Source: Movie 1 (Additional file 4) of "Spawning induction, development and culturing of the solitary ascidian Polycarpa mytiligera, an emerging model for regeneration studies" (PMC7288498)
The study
The authors follow the reproduction of a solitary Red Sea ascidian (sea squirt) in the field and in aquaria, test how temperature and day length affect spawning, set up culture in open and closed seawater systems, and describe the early life stages. Adults were collected from the wild; eggs and sperm are released into the water, where fertilisation is external.

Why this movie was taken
It is part of the basic description of development, covering embryogenesis. Live, naturally spawned material is filmed in a single greyscale panel that looks like transmitted light; no label or marker is mentioned, and no treatment is described for this movie. The paper gives 25 °C for this part of development. The clock at top left is in hours:minutes and runs from 00:00 to 10:30 in the usable frames; the paper does not say what time zero refers to. The frame interval is not stated. Scale bar 150 µm.

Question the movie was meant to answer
How does the outward form of the embryos change over time, and how long do the changes take?

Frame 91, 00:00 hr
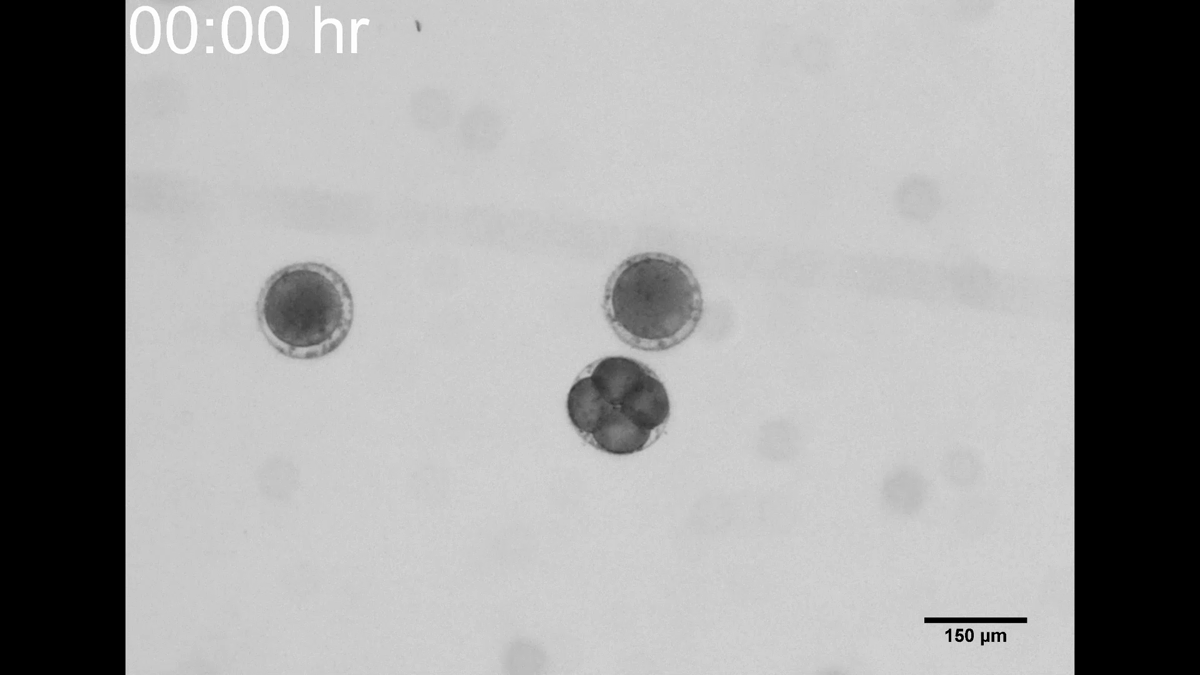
Each *Polycarpa* egg is a yolky cell sealed inside a vitelline coat, about 120–125 µm across if the scale bar holds for this view. In ascidians generally, sperm must cross this coat, and maternal test cells sit in the space beneath it; the small granules around the two uncleaved eggs are probably those cells. The yolk makes the cytoplasm dark in transmitted light. After fertilisation, ascidian embryos cleave in a nearly invariant, bilaterally symmetric pattern, drawing on maternal stores and localised cytoplasmic determinants, then gastrulate, neurulate and extend a tail to become a swimming tadpole larva. The movie asks how that sequence looks from outside in this species, and how long it takes at about 25 °C.

One embryo is already at the four-cell stage, so the clock starts after fertilisation and two rounds of division. Its four blastomeres are similar in size, rounded and separated by deep furrows, meeting around a small central gap. They spread out to touch the coat, leaving perivitelline space only in the corners between them. The other two eggs remain single smooth spheres with an even space all around. They may be unfertilised, fertilised later, or arrested; a single frame cannot decide, but whether they cleave while their neighbour advances will help.

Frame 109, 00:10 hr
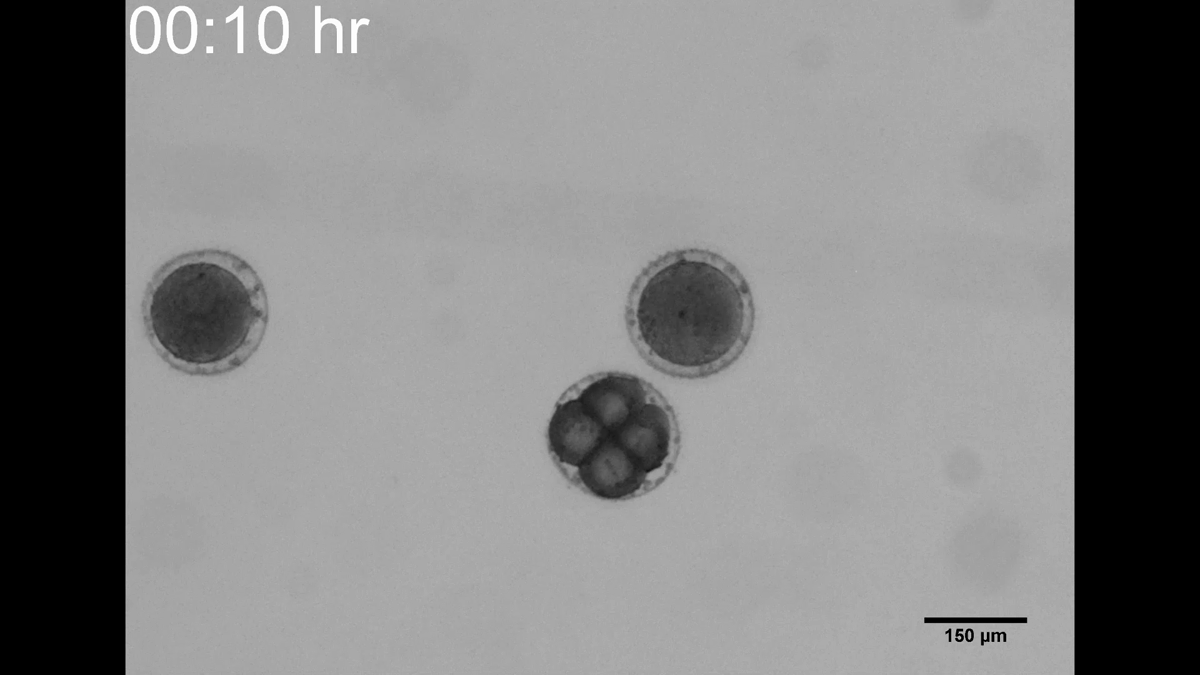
The cleaving embryo is probably going through its third division, or has just finished it. Four rounded, paler profiles now sit in front of darker lobes that show beyond their edges, as expected if an animal and a vegetal tier of four cells are seen almost end-on. In other ascidians, third cleavage is roughly equatorial and makes these tiers, parting cytoplasm with different developmental determinants. The pale profiles could instead be yolk-poor cytoplasm around the nuclei or spindles of four cells, brought out by a change in focus, so eight cells is not certain. The front cells now meet in a tight cross where the central gap was.

The other two eggs stay uncleaved, which still fits unfertilised, delayed or arrested eggs.

No egg has grown: all three coats enlarged together by about 1.3-fold at a magnification change. Because the scale bar did not change with it, one of the two views must be misscaled, and absolute egg size stays open between about 120 and 160 µm; either is plausible beside the 145 µm egg of *Ciona* and the 175 µm egg of *Ascidiella* (PMC8718802).

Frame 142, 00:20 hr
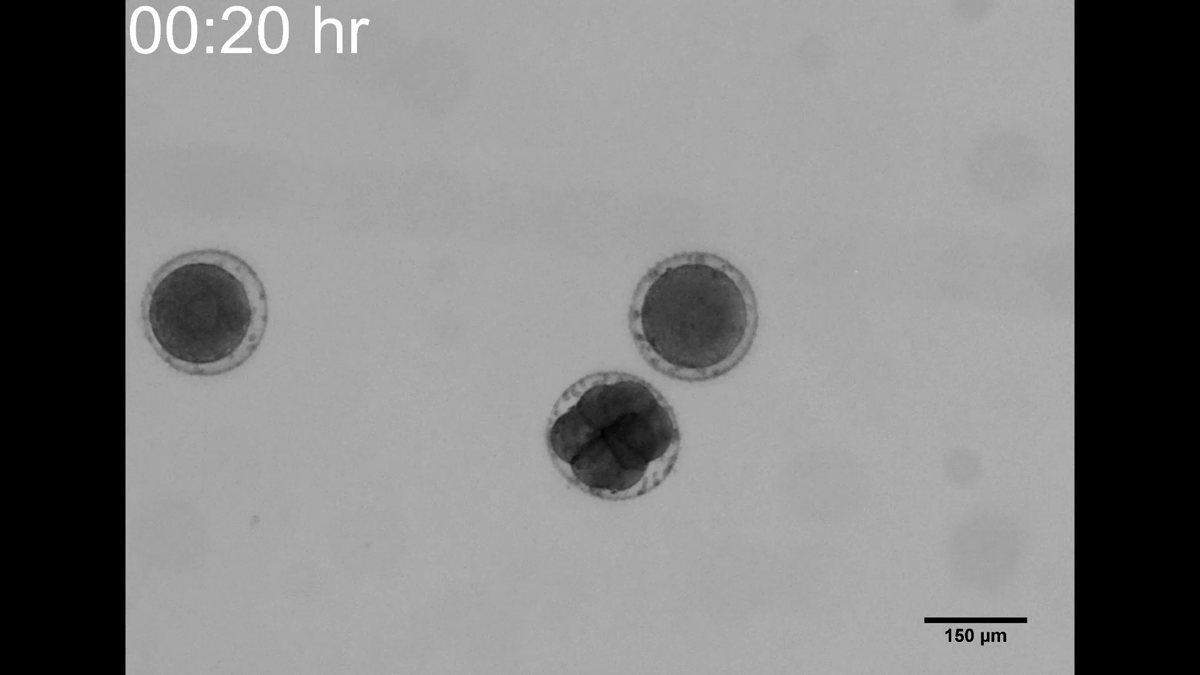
The cleaving embryo has probably completed its third division and now has about eight cells, stacked in two overlapping layers. The neat four-part cross has given way to an irregular cluster with new oblique boundaries, and it is darkest toward one side, where light likely passes through more than one yolky blastomere. The pale centres have mostly gone. That favours my alternative at 00:10: they were probably yolk-poor zones around nuclei or spindles in four cells preparing to divide, rather than a finished front tier. A turn of the embryo inside its coat could also produce part of this change, so the count is not firm.

The cluster has drawn away from the coat on two opposite sides, leaving wider perivitelline space with granules in it, as expected if the cells are regrouping or the embryo has tilted, without any growth.

The other two eggs remain uncleaved; surface marks on the nearer one moved, so it probably rolled slightly.

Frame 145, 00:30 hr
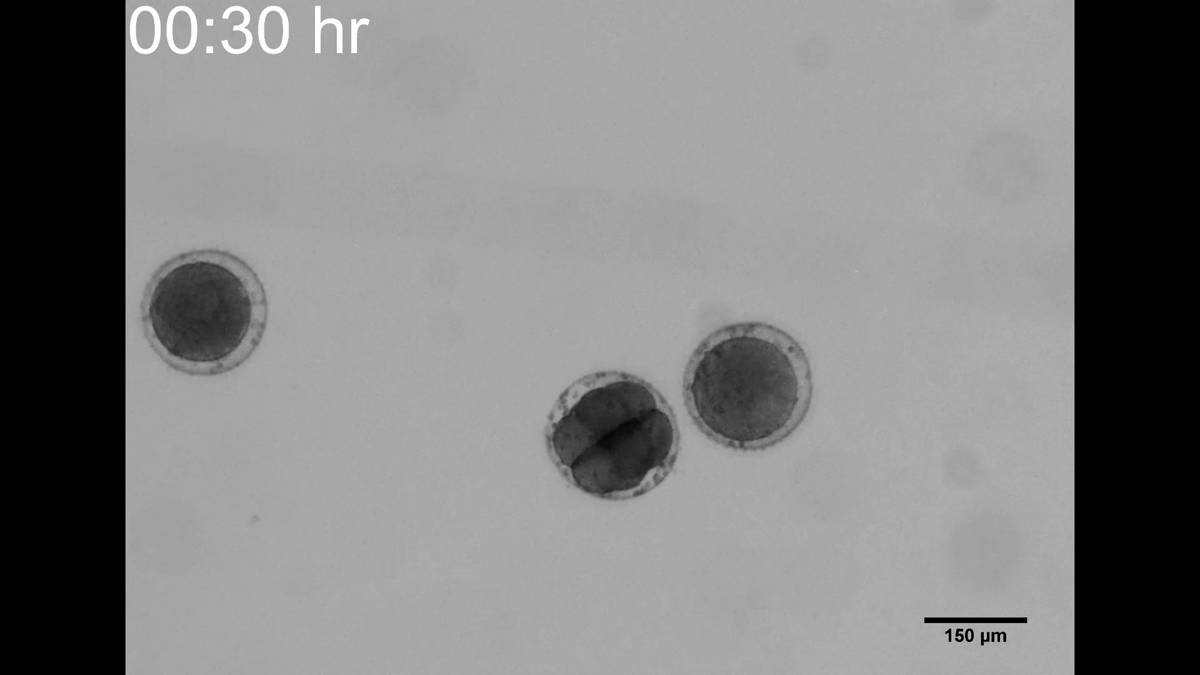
The blastomeres have probably settled into interphase after their third division and are pressing together. In other ascidians, early blastomeres round up for mitosis, then relax and flatten against their neighbours as cortical tension falls and contacts widen. Here the bulging lobes and deep notches of 00:20 have given way to a smoother outline, with one long, straight, dark boundary running across the embryo and shorter contacts branching from it. This fits a division completed shortly before. About four large profiles are readily distinguished, so eight cells still requires others to lie beneath them. The long boundary could be the bilateral midline or the border between animal and vegetal tiers; this view cannot tell which.

The embryo still fills about the same space in its coat, so its cells are rearranging contacts, not growing.

The other two eggs remain uncleaved, increasingly out of step with their neighbour. The nearer one has shifted around the embryo and its surface marks have changed, probably through passive drift and rolling.

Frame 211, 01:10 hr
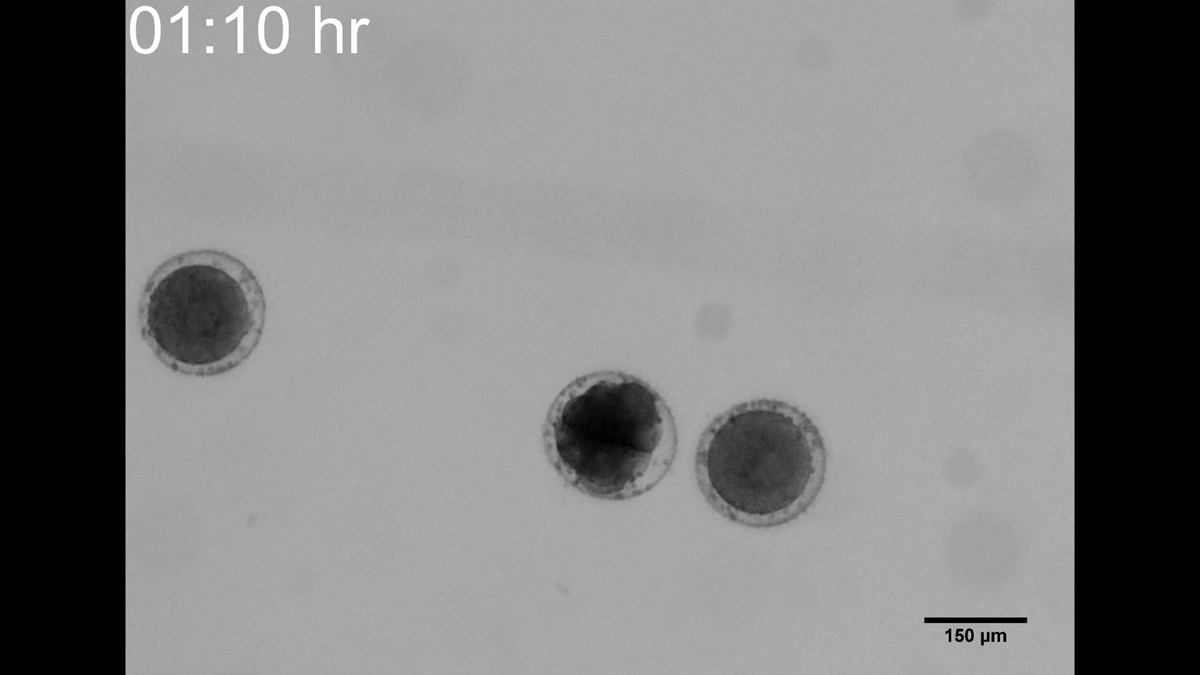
The embryo is cleaving rapidly, probably passing from about eight cells to 16 and then toward 32, though overlapping yolky cells prevent a count. By 00:40 its smooth outline had broken into rounded lobes, some small and pale at one edge. By 00:50 it was compact, with contacts arranged almost in mirror image about a straight line, as expected of ascidian bilateral cleavage. At 01:00 smaller lobes scalloped the edge, suggesting another division. These shape changes support the rounding and flattening cycle proposed at 00:30, at roughly 20–30 minutes per round. Such cycles typically run on maternal stores with little or no growth, so cells get smaller.

At 01:10 the embryo is lopsided, darker on one side of a sharp boundary and withdrawn from part of the coat. It has probably turned to a side view; uneven yolk or unsynchronised division could contribute, and nothing here shows gastrulation.

The other eggs remain uncleaved through these rounds, making a short delay less likely than non-fertilisation or arrest.

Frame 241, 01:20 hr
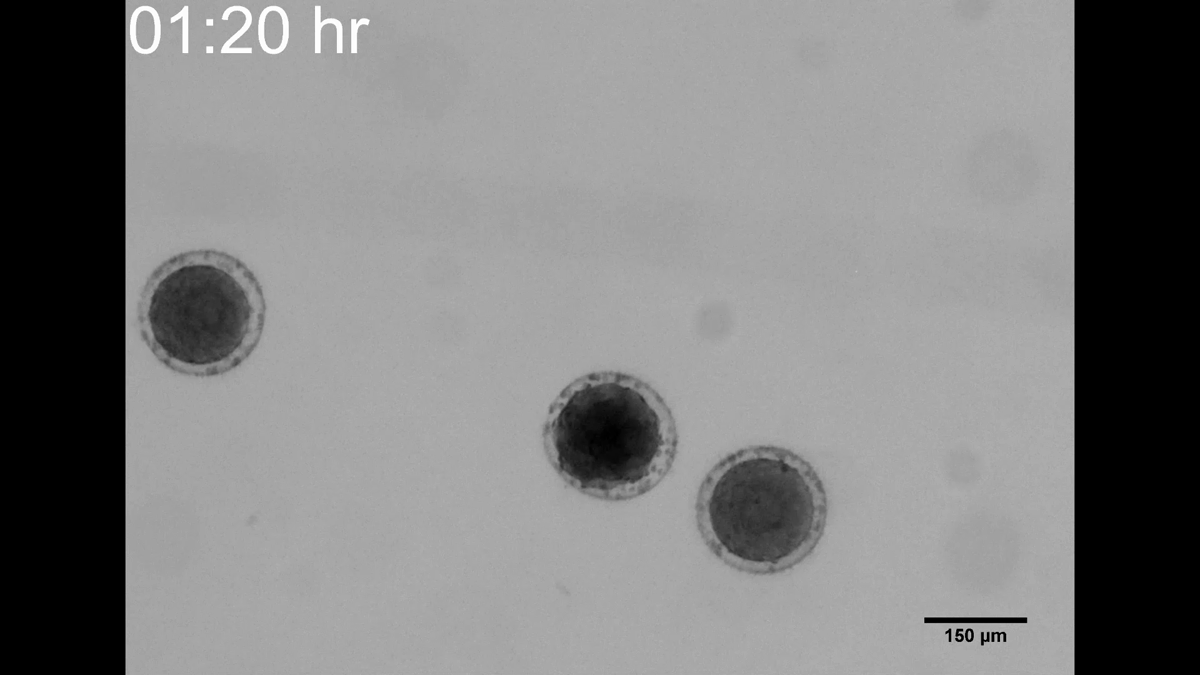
The embryo has packed its blastomeres back into a compact, nearly spherical ball, probably at about 32 cells or slightly beyond, though a count is not possible. The big lobes, sharp boundary and one-sided gap of 01:10 have given way to a finely bumpy outline with small facets. Smaller cells flattening against one another after a division would do this. A turn toward an end-on view could also hide the boundary, and both may have happened within these ten minutes. The lopsidedness therefore looks like a passing phase or viewpoint, not a lasting deformation, and no gastrulation pit is visible.

The embryo is much darker than the uncleaved eggs, especially at its centre. It need not contain more yolk: its many cell boundaries probably scatter light that passes more easily through a single cell.

Granules, probably test cells, are now visible around most of the embryo. The other eggs still have not cleaved; the nearer one has only drifted and rolled.

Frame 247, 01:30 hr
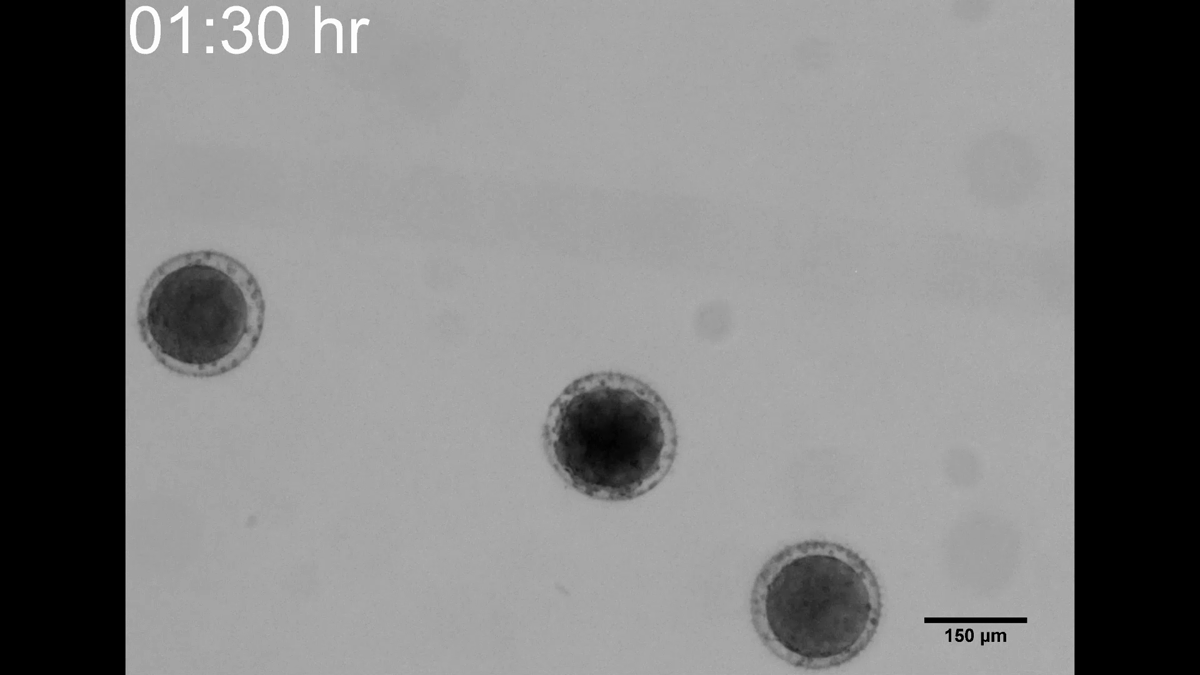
The embryo is still in late cleavage, and its blastomeres have probably begun to round up for another division, perhaps from about 32 cells toward 64. The finely faceted edge of 01:20 now carries broader, shallow lobes, with paler, rounded cells around the rim of a dark core. Rounding would follow the flattened phase by about ten minutes, in keeping with the earlier rhythm, but the change is small and a slight roll could expose different cells. The pale rim fits a single layer of cells at the edge, with the centre dark because light crosses several.

The embryo has shifted within its coat, widening the perivitelline space on one side and narrowing it opposite, while neither has grown. No pit or flattened face marks gastrulation, which in other ascidians starts at about 110 cells.

The nearer uncleaved egg has drifted well away, probably carried by water movement, and both such eggs remain single cells.

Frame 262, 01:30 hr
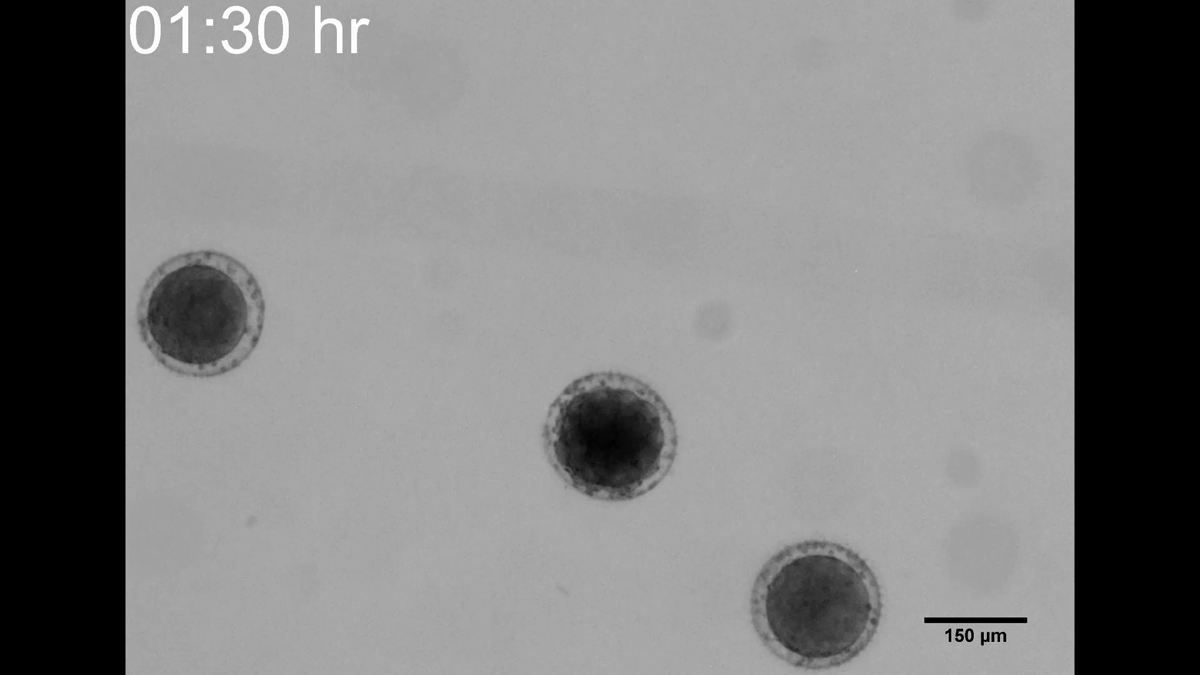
The embryo shows no change. Its shallow rim lobes, dark core and off-centre position in the coat are the same, and the two uncleaved eggs are also unaltered. The clock still reads 01:30, and even the granules in the perivitelline space, probably test cells, have kept their places. This is most likely one recorded moment held on screen, so the stillness is not evidence that cleavage has paused or that the embryo has arrested.

The interval therefore neither supports nor weakens my suggestion that the blastomeres are rounding up for another division. If they are, the next time point should show smaller facets at the edge as daughter cells flatten together. If the lobes only came into view because the embryo rolled, the cells need not look smaller. The uncleaved eggs have had no additional time to divide, so their status is no clearer either.

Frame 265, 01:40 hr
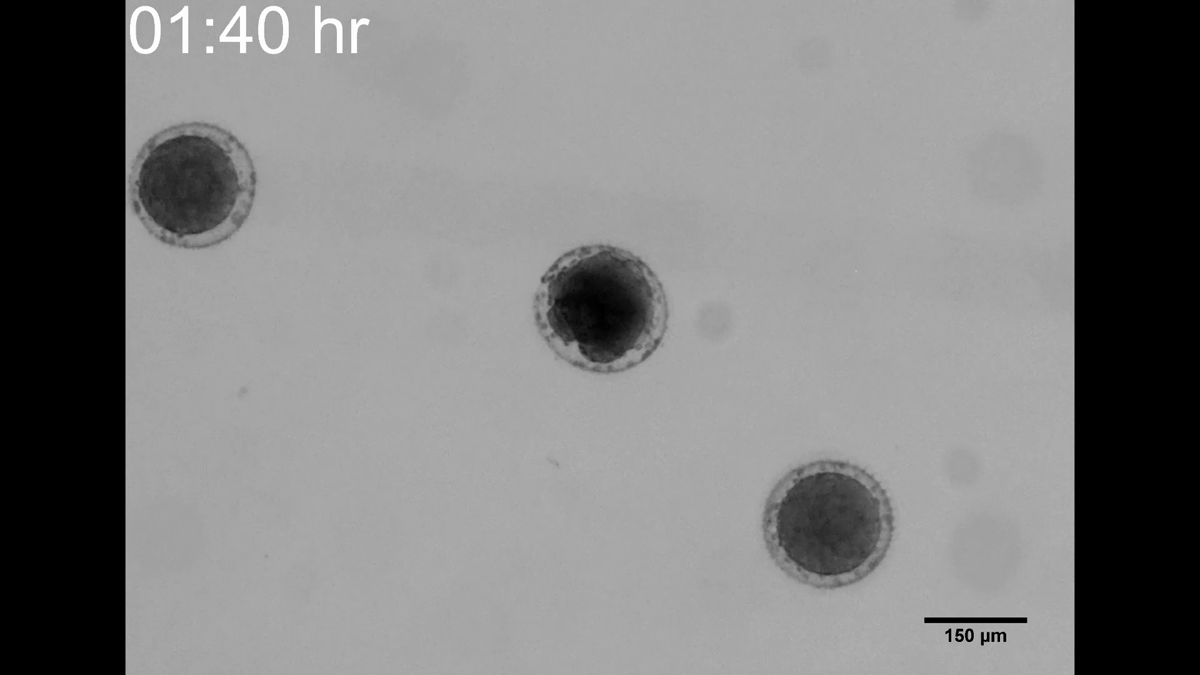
The embryo has become asymmetric. One face is a smooth, compact dome, while the opposite side is indented by a deep notch beside a protruding lobe, and the perivitelline space there is wider. My 01:30 prediction of uniformly smaller facets is not clearly met, so another division is neither confirmed nor excluded.

The notch may be an early sign of gastrulation: in other ascidians the vegetal face flattens and then sinks inward as endoderm precursors constrict at their outer ends and shorten. At this pace, an embryo about 100 minutes past four cells could be near that stage. However, vegetal blastomeres rounding up unevenly for division, or a roll into side view, would look similar, and the comparable lopsidedness at 01:10 soon disappeared. A notch that persists and deepens would favour gastrulation.

The embryo still occupies about the same space in its coat. Neither uncleaved egg has divided, and the nearer one has drifted slightly farther away.

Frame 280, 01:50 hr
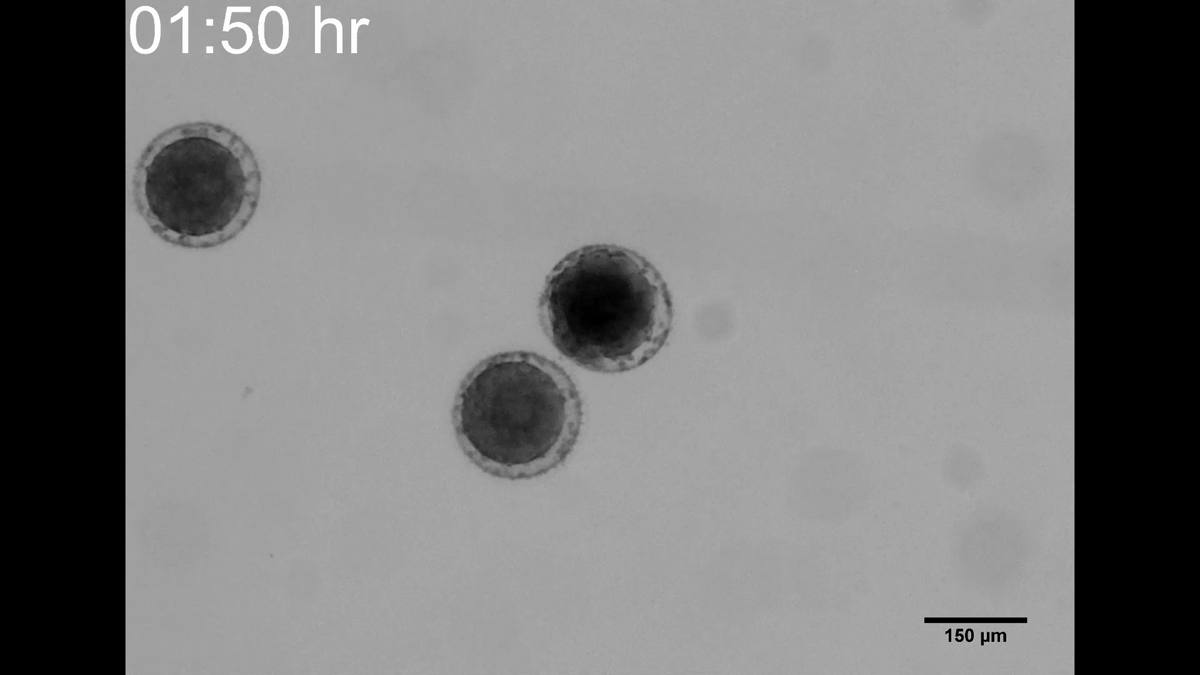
The embryo has regained a compact, nearly round outline, so the 01:40 notch did not persist as a visible indentation. This weakens my suggestion of early gastrulation. Vegetal blastomeres that had rounded up unevenly for division may now have flattened together again; the finely bumpy edge is compatible with smaller daughter cells, but they cannot be counted. Alternatively, the embryo may have turned so that a shallow depression faces toward or away from us, hidden by the dark, yolky core. The paler rim is broadest on the side that was notched, and the wider perivitelline space now lies elsewhere, which allows for a roll. Gastrulation is therefore neither established nor excluded.

An uncleaved egg now lies against the embryo's coat. It is probably the one that had drifted away, carried back passively, though a gap in the record this long cannot exclude a different egg. Both uncleaved eggs in view remain smooth single cells, which further favours non-fertilisation or arrest over delay.

